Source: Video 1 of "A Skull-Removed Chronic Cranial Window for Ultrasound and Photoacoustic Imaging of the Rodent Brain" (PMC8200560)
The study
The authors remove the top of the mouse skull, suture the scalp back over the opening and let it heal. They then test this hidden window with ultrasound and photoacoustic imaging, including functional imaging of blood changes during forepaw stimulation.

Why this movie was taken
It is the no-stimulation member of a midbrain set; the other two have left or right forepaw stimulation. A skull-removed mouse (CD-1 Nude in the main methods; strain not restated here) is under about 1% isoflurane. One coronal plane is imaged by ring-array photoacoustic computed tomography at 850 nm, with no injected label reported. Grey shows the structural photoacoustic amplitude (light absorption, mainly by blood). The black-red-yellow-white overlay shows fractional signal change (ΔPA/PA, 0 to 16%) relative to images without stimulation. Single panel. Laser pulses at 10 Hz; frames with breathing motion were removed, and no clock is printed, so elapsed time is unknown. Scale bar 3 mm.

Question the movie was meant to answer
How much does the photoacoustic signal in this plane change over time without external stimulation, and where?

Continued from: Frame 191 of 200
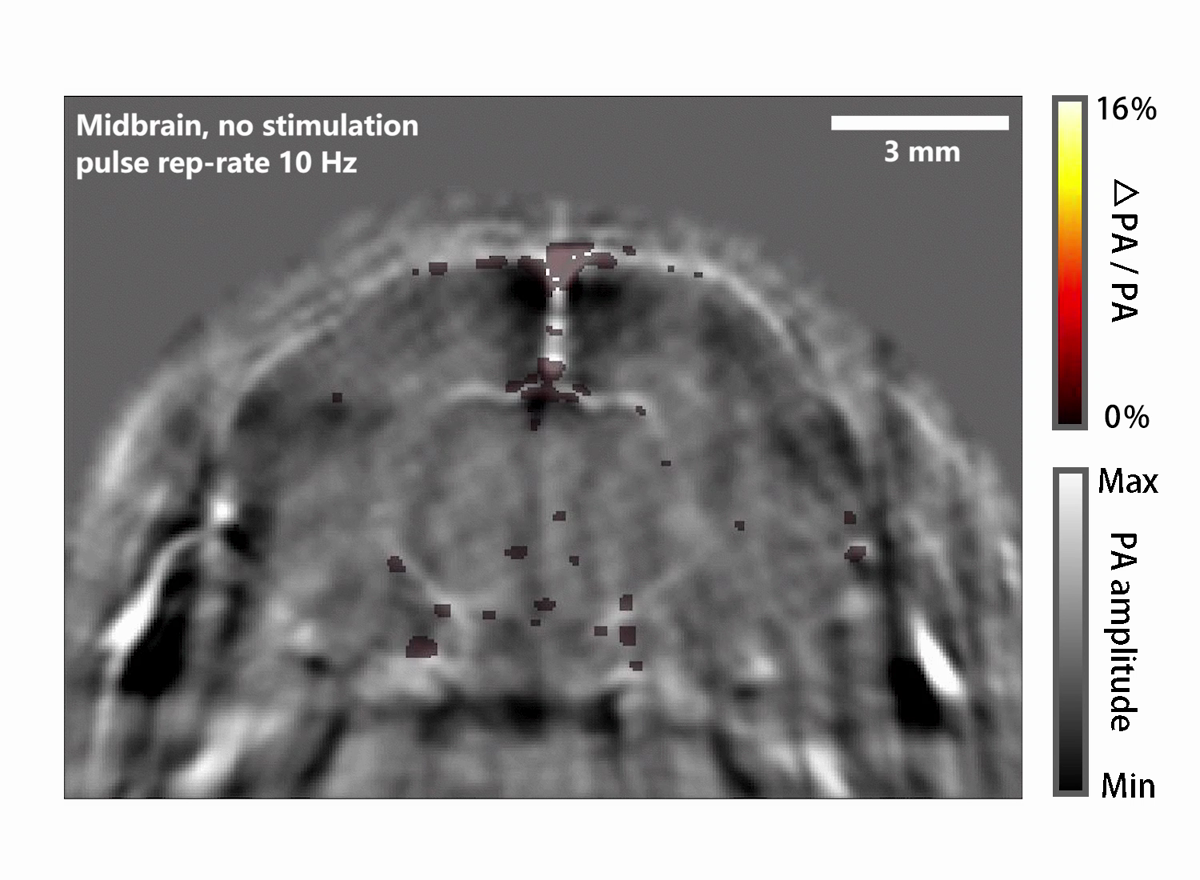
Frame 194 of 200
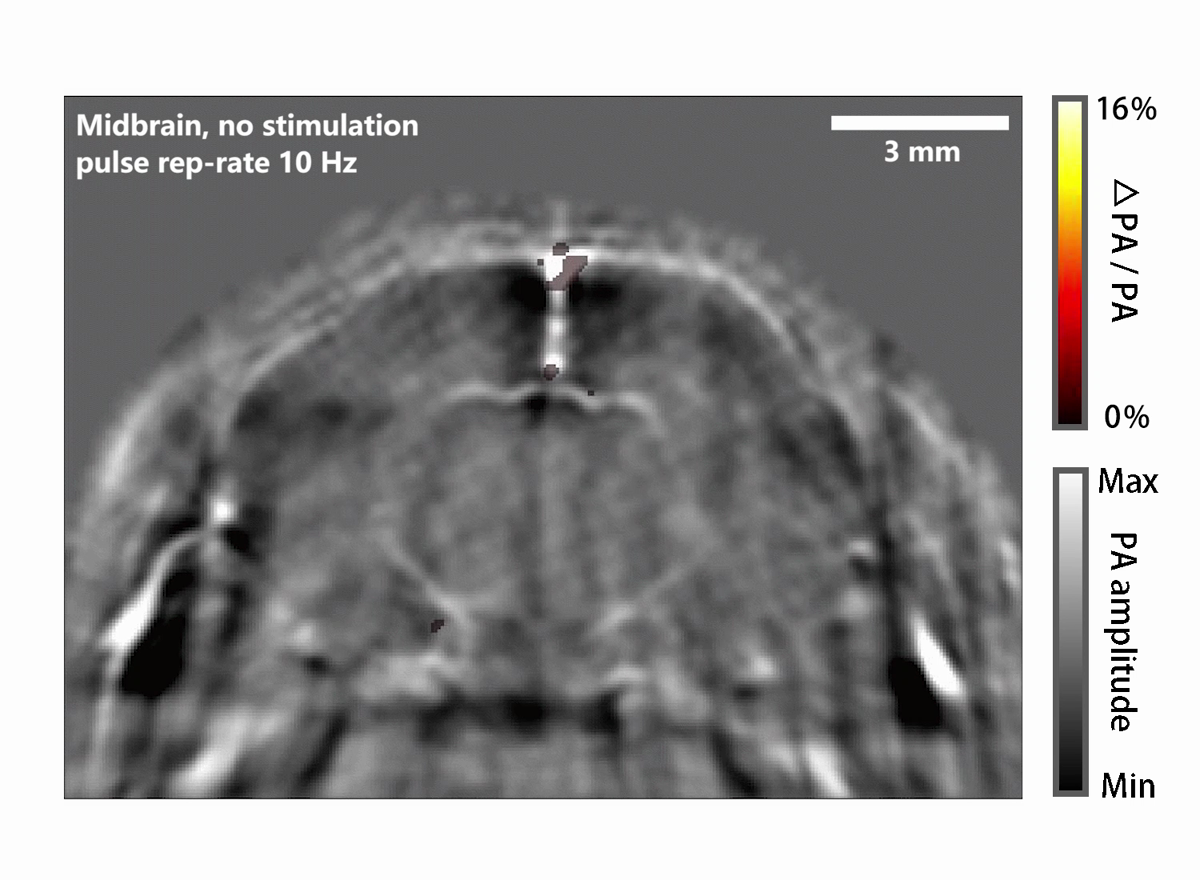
The midline vessels fall most of the way back toward baseline, and the deep tissue quiets with them. The wide pattern at frame 191 was therefore a brief fluctuation, not the end of a gradual rise. By frame 194 ΔPA/PA has left the dorsal surface, the lateral vessel and almost all of the central arch, and only one deep speck remains, near an oblique ventral vessel. Because so many separate deep sites clear at once, independent pulsation of each vessel now looks less likely than a plane-wide disturbance such as residual motion, laser variation or a noisier acquisition.

The presumed sagittal sinus stays marked along one side, with a sharp oblique border through its lumen, and a patch persists at the foot of the fissure vessels. A real rise in blood volume or oxygenation would probably fill the sinus more evenly, so slight displacement fits this remnant somewhat better, though uneven venous filling or the display cutoff could also produce it. Cortex shows no regional response.

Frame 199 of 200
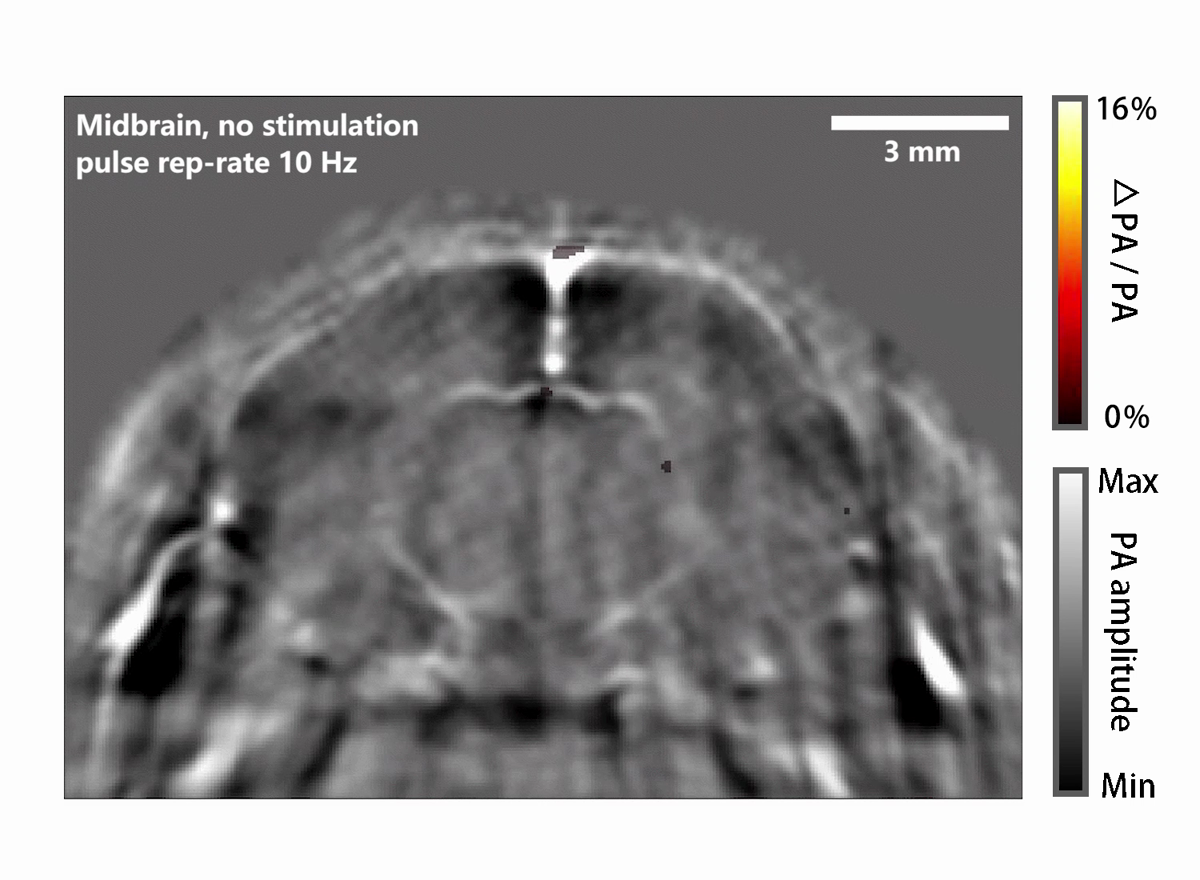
The midline vessels end the movie close to baseline. ΔPA/PA leaves the foot of the fissure vessels and shrinks on the presumed sagittal sinus, from the oblique side band to two small patches at frame 197, then to a thin strip along its upper edge at 199; a speck on the central arch remains. A strip confined to that steep edge fits slight vertical motion or a small change in vessel width better than a rise in blood volume filling the whole lumen, though the display cutoff could also leave such a remnant.

Deep sites behave differently: specks near one oblique ventral vessel, the ventral midline and a lateral vessel appear at 197 while the sinus is fading, and clear by 199. My frame 194 preference for a single plane-wide disturbance therefore looks too strong; local pulsation or noise must contribute.

Without stimulation, the signal thus wanders reversibly, by roughly half a percent where it is marked, mainly at the midline vessels, with scattered deep flicker and no sustained regional cortical response.

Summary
The anaesthetized brain is seen through its blood: haemoglobin absorbs at 850 nm, so the signal follows mainly blood volume and, less strongly, oxygenation. In other work, active neurons dilate nearby arterioles and raise both over seconds; here no stimulus was given.

The plane starts near baseline, with one-sided marking of the presumed superior sagittal sinus (frame 1). The midline vessels then repeatedly leave baseline and recover. Sinus, fissure vessels and central arch are broadly marked at frames 18, 21, 26, 51, 73, 78, 84, 92, 103 and 191, with 84 and 191 equally wide. The plane is blank at 43, 59, 65, 81, 100, 109, 147, 166 and 183, and nearly quiet at 23, 29, 56 and 199. Deep and cortical specks come and go, often with the midline but sometimes without it.

Each picture is held for two or three frames, and a full pattern lasts one or two pictures. How much of the sinus is marked in one picture does not predict the next, and no rhythm stands out. This fits pulsation, residual motion or laser variation better than sustained vascular change, although elapsed time is unknown. The structural image is the same throughout and is probably a fixed reference, so its stability does not exclude movement.

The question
The movie answers this partly. Without stimulation, the signal varies reversibly between no marked change and a low-level change near the bottom of the 16% scale; the overlay colour corresponds to roughly half a percent. In the companion forepaw-stimulation movies the same display reaches several percent and marks more of the plane, with variation from picture to picture there too. Variation here is concentrated in the presumed sagittal sinus, fissure vessels, central arch and dorsal surface, with scattered specks deeper and in cortex. Frames 26, 51, 84 and 191 show the wide pattern; frames 81, 109 and 183 show the blank state. No frame shows a sustained regional cortical response. The exact size, sign and timing cannot be read, because the overlay has an apparent cutoff, seems confined to the brain outline, and carries no clock. Nor does this movie separate blood changes from motion or laser variation.

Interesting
The sinus, fissure vessels and central arch often change together, and the fourteen pictures with the fullest sinus marking all have deep specks too, against fewer than half of the others. The vessels might share venous pressure pulses, since superficial and deep cerebral veins eventually join downstream; in photoacoustic work, breathing and heartbeat are filtered out as repetitive noise [PMC11286379]. Recurrence is certain; a vascular cause is a low-confidence guess. ECG and breathing records, with per-pulse laser energy and a post-mortem control, would test it.

The sinus often changes only in part: one side at frames 1 and 131, more of the other side at 120 and 125, both margins at 56, the upper edge at 199. This could reflect vessel displacement, changing width, or streams of differently oxygenated blood from tributaries. Displacement seems somewhat likelier, because the favoured side changes and marks across the plane follow steep vertical edges more closely than brightness; confidence is moderate to low. Signed maps from motion-registered raw images would test it, together with multiwavelength oxygenation and Doppler flow.

Sites near the oblique ventral vessels recur, sometimes while the midline is quiet (frames 68, 106 to 108, 111 and 122). They could be pulsating arteries, or simply noise where light is weak. Confidence in a vascular source is low. ECG-sorted averaging, Doppler ultrasound and comparison with an absorbing phantom at the same depth would distinguish these.

